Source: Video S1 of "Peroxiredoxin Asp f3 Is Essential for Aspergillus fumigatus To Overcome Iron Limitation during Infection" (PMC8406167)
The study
The authors work with the mould A. fumigatus and test what the peroxiredoxin Asp f3 and its relative Af3l1 do, using mutants grown with different amounts of available iron or exposed to hydrogen peroxide, human granulocytes or serum, and in infected mice.

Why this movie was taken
It belongs to a set following hyphae of a double mutant at different incubation times, with mitochondrial shape and movement used as a readout of the state of individual hyphae. The strain lacks af3l1, and its aspf3 gene is under a doxycycline-inducible promoter, here without doxycycline (repressed). Conidia were grown at 37°C, 5% CO2, in RPMI 1640 with 100 ng/ml FeSO4 and 200 µg/ml lactoferrin, which binds iron; this hypha was filmed after 12 h. Green: mitochondrion-targeted GFP, from confocal stacks covering the whole hypha; grey appears to be a bright-field overlay. Single panel, 6 frames; frame interval not stated. Printed scale bar 10 µm.

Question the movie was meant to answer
What do the mitochondria in this hypha look like at this time point, and do they change position or shape between frames?

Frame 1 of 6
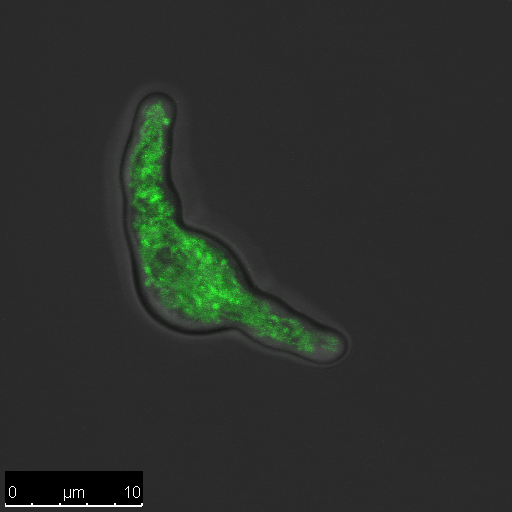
This is a young *A. fumigatus* germling: a swollen conidium, the broad central body, has put out two germ tubes, about 10 and 8 µm long. In healthy hyphae of this fungus, mitochondria form tubular, highly dynamic networks, carried along the cytoskeleton and reshaped by fusion and fission. Lethal oxidative stress fragments that network irreversibly and stops its movement [PMC5960683].

Mitochondria need iron for heme and iron-sulphur clusters, and their respiration yields peroxide. Here lactoferrin limits available iron, while the cell lacks Af3l1 and has *aspf3* repressed, so two peroxiredoxins are missing or depleted. The movie asks whether the mitochondria can still move and remodel under that combination.

At 12 h the mitochondria fill the conidial body and most of both germ tubes as dense short threads and bright spots. They thin toward the tips, with a break just behind the tip of the shorter tube. The cell outline is smooth and intact, and there is no collapse into clearly separate round fragments. Long single tubules are hard to make out, and overlap through the depth of the cell could make separate mitochondria look like one mesh. The dark gap in the body is probably a vacuole or nucleus that excludes mitochondria. Such short tubes may reflect slow growth in low iron, but no control is shown. Whether the mitochondria move, or the tips are growing, cannot be judged from one frame.

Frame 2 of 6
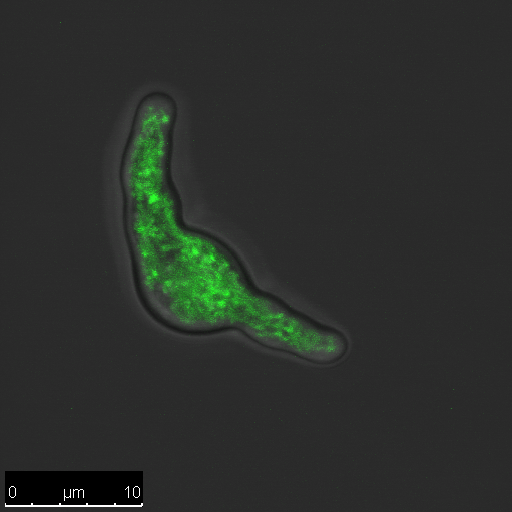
The mitochondria are rearranging inside a cell whose outline stays put, so this germling still moves its organelles despite limited iron and the missing peroxiredoxins. In the longer germ tube near the conidial body, a broad bright patch has narrowed in place to one compact cluster, and the zone between it and the body is thinning. At the apex of that tube the mesh has also thinned: its front has drawn back by about 0.4 µm and left an arc of mitochondria beside one bright spot. In the body, a short rod now lies across the space beside the dark gap, whose shape has changed, and mitochondria have cleared from part of the rounded outer cortex. In the shorter tube, the mitochondrial mesh now fills the break that lay just behind the tip.

These local changes differ in direction, which argues against drift of the whole cell. Transport along the cytoskeleton is the likely cause; in *A. nidulans* it depends largely on actin. Fusion or fission may contribute, but single mitochondria cannot be followed through this dense mesh. Neither tip has visibly extended, though with the interval unknown this does not show that growth has stopped.

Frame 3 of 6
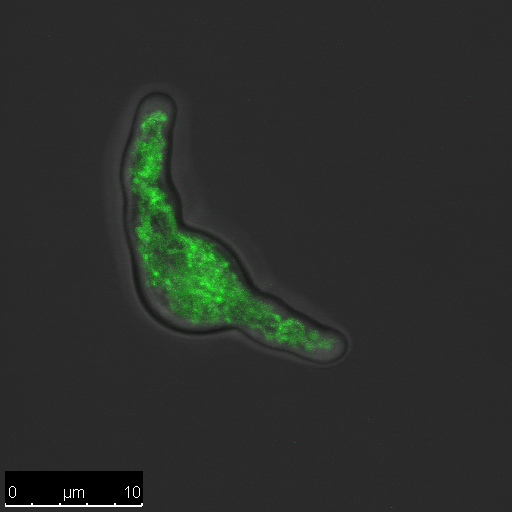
The mitochondria keep redistributing, most strongly in the two germ tubes, while the wall outline again stays fixed. In the longer tube, the compact cluster has spread into a slanting band across the tube. The zone that was thinning near the conidial body has opened into an oval gap just over 1 µm wide and about 2 µm long, bordered by mitochondria and crossed by a faint strand. A nucleus or vacuole may have pushed them aside, though neither is labelled, or the mitochondria may simply have moved away. At the apex the front has drawn back a little further, and the arc and the bright spot have joined into a cap. In the shorter tube, parallel threads have given way to a loop-like arrangement, which could be one curved mitochondrion or several neighbours.

The conidial body changes less: the short rod beside its dark gap and the cleared cortex both persist. This mix of moving and near-stationary mitochondria fits local transport or organelle crowding better than bulk cytoplasmic flow. The mesh still looks connected rather than broken into separate spheres, so there is no sign of severe fragmentation; fusion and fission remain unresolved. Neither tip has visibly advanced.

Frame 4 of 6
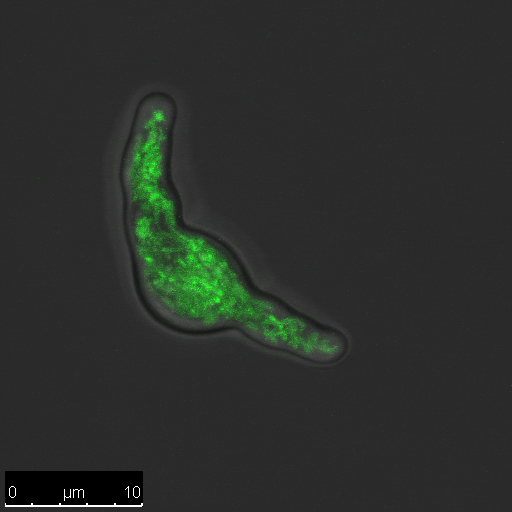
The germling's mitochondria are still being repositioned, and one earlier change has partly reversed: a thin mesh now re-enters the patch of conidial cortex that had been cleared. Clearing followed by refilling suggests ordinary organelle traffic rather than progressive retreat from the wall.

In the longer tube, the mitochondria that bordered the oval gap on its outer side have gathered into a compact cluster, and a dark break now separates it from the slanting band. The band still continues along the opposite wall. This could be fission, or simply threads sliding apart, since thin connections may be too dim to see. Nearer the tip, the broad mitochondrial cap has narrowed to its bright spot on a slender strand. In the shorter tube, the arched limb of the loop nearer the tip persists, while the mitochondria behind it now cross in an X around a small dark hole. Part of the loop is therefore stable and part is not, which fits several neighbouring mitochondria better than one fixed ring.

The thin rod in the body persists, so mobility remains uneven. Despite the local break, I see no cell-wide fragmentation, and neither tip has visibly extended.

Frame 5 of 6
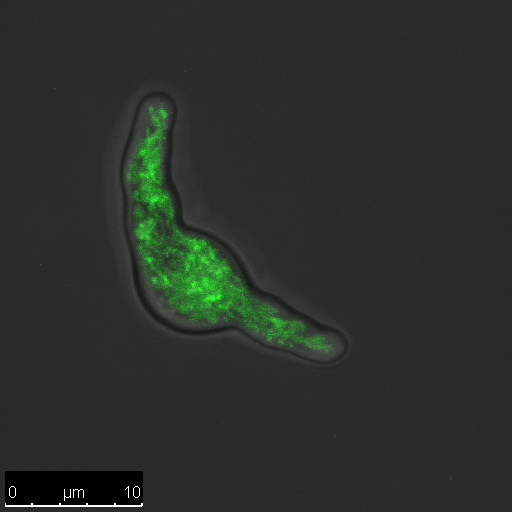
The mitochondria keep shuttling back and forth, and several of the last interval's changes are reversing or proving temporary. In the longer germ tube, faint mesh now fills much of the dark break between the compact cluster and the band. The cluster stays put, apart from a short extension inward, and the oval gap beside it remains open. The refilling weakens fission as the explanation for the break: threads probably slid apart and back, although re-fusion would look the same. Nearer the tip, a second short prong has appeared beside the bright spot, making a small fork.

In the conidial body, the rod that persisted through three frames is fainter and broken into an irregular line, so it may be bending, moving or blending into the mesh. Mitochondria have again thinned from the rounded cortex. In the shorter tube, the terminal mitochondria form a compact streak along the tube axis, slightly farther from the tip.

With both tips and the wall unchanged, this looks like local, reversible transport within a mesh that still looks mostly continuous, with no progressive fragmentation.

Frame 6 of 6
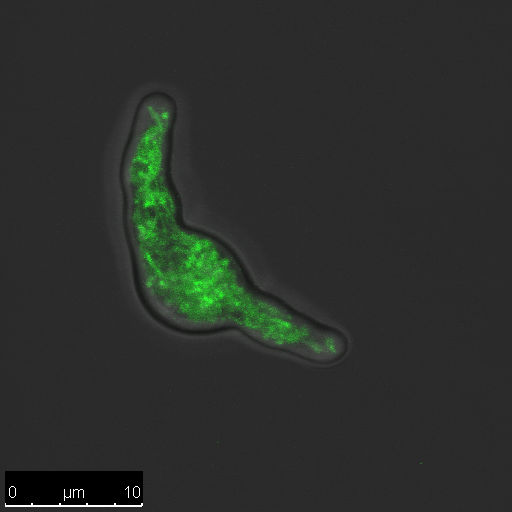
The mitochondria are still moving and changing shape in the final frame, so this germling keeps its organelle dynamics throughout the movie. In the conidial body, a slender rod nearly 2 µm long now runs along the outer side of the dark gap, parallel to the wall, where the previous frame showed a spot and a short streak with a gap between them. It is not the earlier rod, which lay across the cell on the gap's other side. The two pieces may have aligned or fused, or a thin mitochondrion may have come into view.

In the longer tube, the compact cluster has loosened, and mitochondria now curve around a small dark space farther along, which could be an unlabelled organelle or just room between tubules. The apical fork persists: its bright spot stays almost in place while the other prong is now a clearer, slender strand. In the shorter tube, the terminal streak has become a faint strand with a spot beyond it, nearer the tip.

The rounded cortex has only partly refilled, and neither tip has extended. At 12 h, these mitochondria are not immobilised and show no cell-wide breakdown into separate spheres, despite limited iron and peroxiredoxin repression. Without a control, milder slowing or partial fragmentation hidden in the dense mesh cannot be excluded.

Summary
This *A. fumigatus* germling keeps a dense, mobile mitochondrial population although iron is limited, Af3l1 is absent and *aspf3* is repressed. Mitochondria need iron for respiration and produce peroxide as they respire, so their shape and movement can report cell state. All six frames were taken around 12 h; the interval is unknown, so no rates can be given.

In frame 1, short threads and spots fill the conidial body and most of both germ tubes. By frame 2 they have regrouped: a bright cluster narrows in the longer tube, its apical mesh thins, and a break behind the shorter tube's tip fills. In frame 3 the cluster becomes a slanting band and a gap opens near the body, which stays open to the end. In frame 4 a second cluster forms beside that gap, split from the band by a dark break that faint mesh largely refills by frame 5. In frame 6 a new slender rod lies along the outer side of the body. The wall and both tips stay fixed throughout. Local cytoskeletal transport probably drives these changes, several of which reverse; fusion and fission may contribute.

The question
The movie answers this partly. Frame 1 shows mitochondria as a crowded, mostly continuous-looking mesh, without cell-wide breakdown into separate spheres, although overlap in depth could hide partial fragmentation. They clearly change position between every pair of frames, and the pattern drifts steadily away from its starting arrangement while the wall does not move. Movies of another hypha of this mutant, later in the series, show the alternatives: at 24 h many mitochondria are separate round bodies that still shift, and at 72 h broken-up blocks keep the same pattern in every frame once drift of the whole cell is removed. The 12 h cell resembles neither. Local arrangements also change shape, but the mesh is too dense to follow one mitochondrion, so true elongation, fusion or fission remains unproven. The result supports a living, dynamic cell at 12 h. With one hypha, no untreated control and no interval, it cannot show whether movement is normal or slowed.

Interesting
1. Mitochondria move while neither tip visibly extends, and the tubes are only about 8–10 µm long at 12 h. Iron shortage may limit growth before it limits organelle transport. Confidence is low, because the filming may simply be short. Timed growth measurements with added iron, or with *aspf3* induced, would test this.

2. The longer tube's apex goes from a broad mitochondrial mesh (frame 1) to a bright spot on a strand (frame 4), then a small fork (frames 5–6). The area filled by mitochondria falls by about 40% by frame 4 and then recovers slightly, while the bright spot stays within about half a micrometre. The thinning is fairly certain, its meaning is not: it could be ordinary fluctuation or retreat from a paused tip, and the partial recovery favours fluctuation. Longer filming with labelled actin and tip secretory vesicles, plus actin disruption, would separate these.

3. Dark spaces in the body and longer tube change shape or appear as mitochondria rearrange around them (frames 1–6). Moving nuclei or vacuoles may displace mitochondria; this is plausible but unlabelled. Vacuoles would be of special interest because this fungus stores excess iron in them and represses that storage when iron is scarce [PMC4232046]. Co-imaging nuclear and vacuolar markers with the mitochondrial GFP would identify them and show which moves first.

